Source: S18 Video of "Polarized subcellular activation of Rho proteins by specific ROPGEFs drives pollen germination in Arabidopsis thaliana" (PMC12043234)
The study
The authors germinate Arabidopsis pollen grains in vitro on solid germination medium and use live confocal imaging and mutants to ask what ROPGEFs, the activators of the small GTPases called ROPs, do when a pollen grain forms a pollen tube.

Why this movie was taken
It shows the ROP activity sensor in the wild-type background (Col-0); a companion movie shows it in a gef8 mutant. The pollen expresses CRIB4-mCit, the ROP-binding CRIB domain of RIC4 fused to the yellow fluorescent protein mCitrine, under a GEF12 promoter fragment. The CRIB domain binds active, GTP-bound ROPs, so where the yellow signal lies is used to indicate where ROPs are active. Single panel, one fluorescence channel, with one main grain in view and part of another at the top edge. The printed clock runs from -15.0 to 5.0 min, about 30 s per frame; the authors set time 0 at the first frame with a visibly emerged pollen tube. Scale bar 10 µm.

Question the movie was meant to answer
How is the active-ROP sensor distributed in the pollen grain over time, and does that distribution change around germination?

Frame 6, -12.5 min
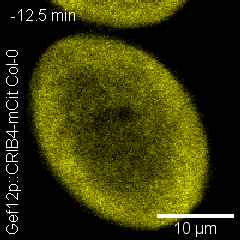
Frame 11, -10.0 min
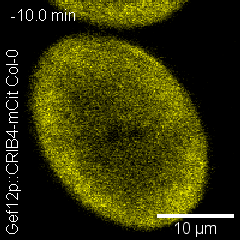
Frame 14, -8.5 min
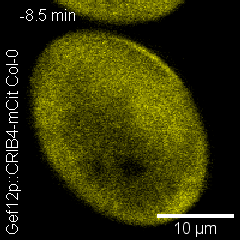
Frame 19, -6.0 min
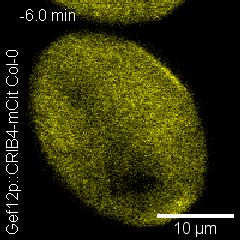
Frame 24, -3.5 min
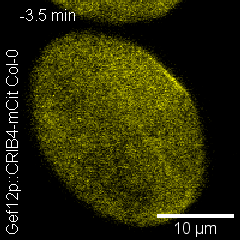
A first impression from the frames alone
Paired dark lobes retreat together toward the opposite end as the ROP patch appears. Seen: two neighbouring sensor-poor lobes lie mid-grain at -11 min, then move several µm toward the end away from the patch by about -7 min, staying paired, while the outline stays put. The start falls within about a minute of the first membrane edge. Inference: if they are sperm cells or another part of the male germ unit, the cargo withdraws from the future exit before germination, although it must later enter the tube; this could clear the exit zone of bulky organelles. Vacuoles would look the same.

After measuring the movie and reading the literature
Pollen's inner cargo backs away before germination
In one pollen grain, about ten minutes before the tube breaks out, a pair of unmarked dark bodies, probably the two sperm cells, moves about 7 µm to the far end, away from the future exit; a 2024 study already reported this kind of retreat for the nucleus that travels with the sperm.

A pollen grain of Arabidopsis carries two sperm cells tethered to the nucleus of the large vegetative cell, together called the male germ unit, which must later travel out through the tube. The first reader saw a pair of dark lobes withdraw from the future exit before the tube appears.

In this one grain the movement is real. Both lobes are present from -15 min. Between -10.5 and -7 min they move about 7 µm to the far end at about 2 µm/min, 2.3-4.2 µm apart, while the outline stays fixed. A broader dim zone moves with them and cytoplasmic signal gathers on the exit side, so the whole interior is rearranged. The first rise at the exit rim comes at -11.5 to -11 min, above baseline noise. The lobes may already be creeping by then, so the two events coincide to about a minute and their order is unresolved.

The evidence against generality should be stated plainly. None of five other movies gave a tracked retreat of several µm. In the gef8 mutant the pair moved about half a micrometre before it was lost from view; in the ROP5 grain the dark spot that could be followed showed no net retreat. GEF12 showed late edge holes that look like vacuoles. ROP1 and the calcium sensor were not informative.

The likely identity is the sperm pair within the germ unit. This is inference: a vegetative-cell sensor should be absent from sperm, but nothing here marks them. Vacuoles, or contents turning through the focal plane, are not excluded; grain area changes by 4% during the move. Any causal role of ROP, and any clearing of the exit, is untested.

The source paper shows both lobe positions in Fig 4C without comment. Its GEF9 kymograph in Fig 1B shows an internal band, probably the signal the authors place around the sperm cells, retreating from about -8 to 0 min. That band starts to move before its own patch peaks near -5 min, which argues against the patch as a necessary first step.

The phenomenon is in print. PMC11211427 showed with markers that the vegetative nucleus in its microtubule cage moves opposite to the germination site (n = 30) as actin forms a collar there, and offers both making space and passive squeezing. What is left is a coincidence in time with active ROP, in one grain. Sperm markers with CRIB4 in many grains, in 3D, would test it.

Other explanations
Small vacuoles, about 15%. For: a vacuole forms opposite the germination site in PMC4404733; GEF12 shows late round edge holes. Against: that vacuole is described with tube growth, while this pair is present from -15 min and translates. 
Focus change or partial rotation of the contents, about 15%. For: 4% area change and deeper lobe contrast (min/med 0.43 to 0.19), one optical plane, and the broad interior changes together. Against: fixed outline and frame-to-frame tracks. No 3D data, so not excluded. 
Passive displacement by cytoplasm gathering at the exit: a rival for mechanism, not identity; not separable here from active transport. 
Stage drift, noise, repeated frames: excluded.

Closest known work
Nearest, opened in passages: PMC11211427 (Nat Commun 2024). Same: Arabidopsis pollen on germination medium, retreat opposite to the germination site before the tube, n = 30, and the same idea that it may make space. Differs: it tracks the vegetative nucleus and microtubules against actin; no ROP sensor in the passages read. Left as new here: only a coincidence in time, in one grain, between a local active-ROP signal and retreat of an unmarked pair. 
PMC4404733 (opened in passages): sperm markers, actin opposite the site, vacuole opposite the site, late germ unit entry; no pre-germination sperm retreat in the passages read. 
PMC12043234 (source, opened): Figs 4C and 1B as above. 
PMC7921805 (not opened, abstract only): saltatory sperm movement in tubes, a later stage.

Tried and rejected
My earlier claim that the patch precedes the retreat by 0.5-1 min is withdrawn: lobe A is already creeping from frame 8, and the GEF9 and gef8 grains do not show that order. My earlier count of 1 of 5 partly consistent movies, by eye, is replaced by tracked distances: 0 of 5 with a several-µm retreat. Automatic local-minimum detection failed even on the main movie's visible lobes and is not used. Seeded tracking works on the main movie, the positive control; in gef8 it is usable only to about -11 min, and in ROP5 only for one spot, as the second seed left the grain. The 25-75 degree rim average is too coarse for onset. The -75 degree rim maximum in a check is the scale bar.

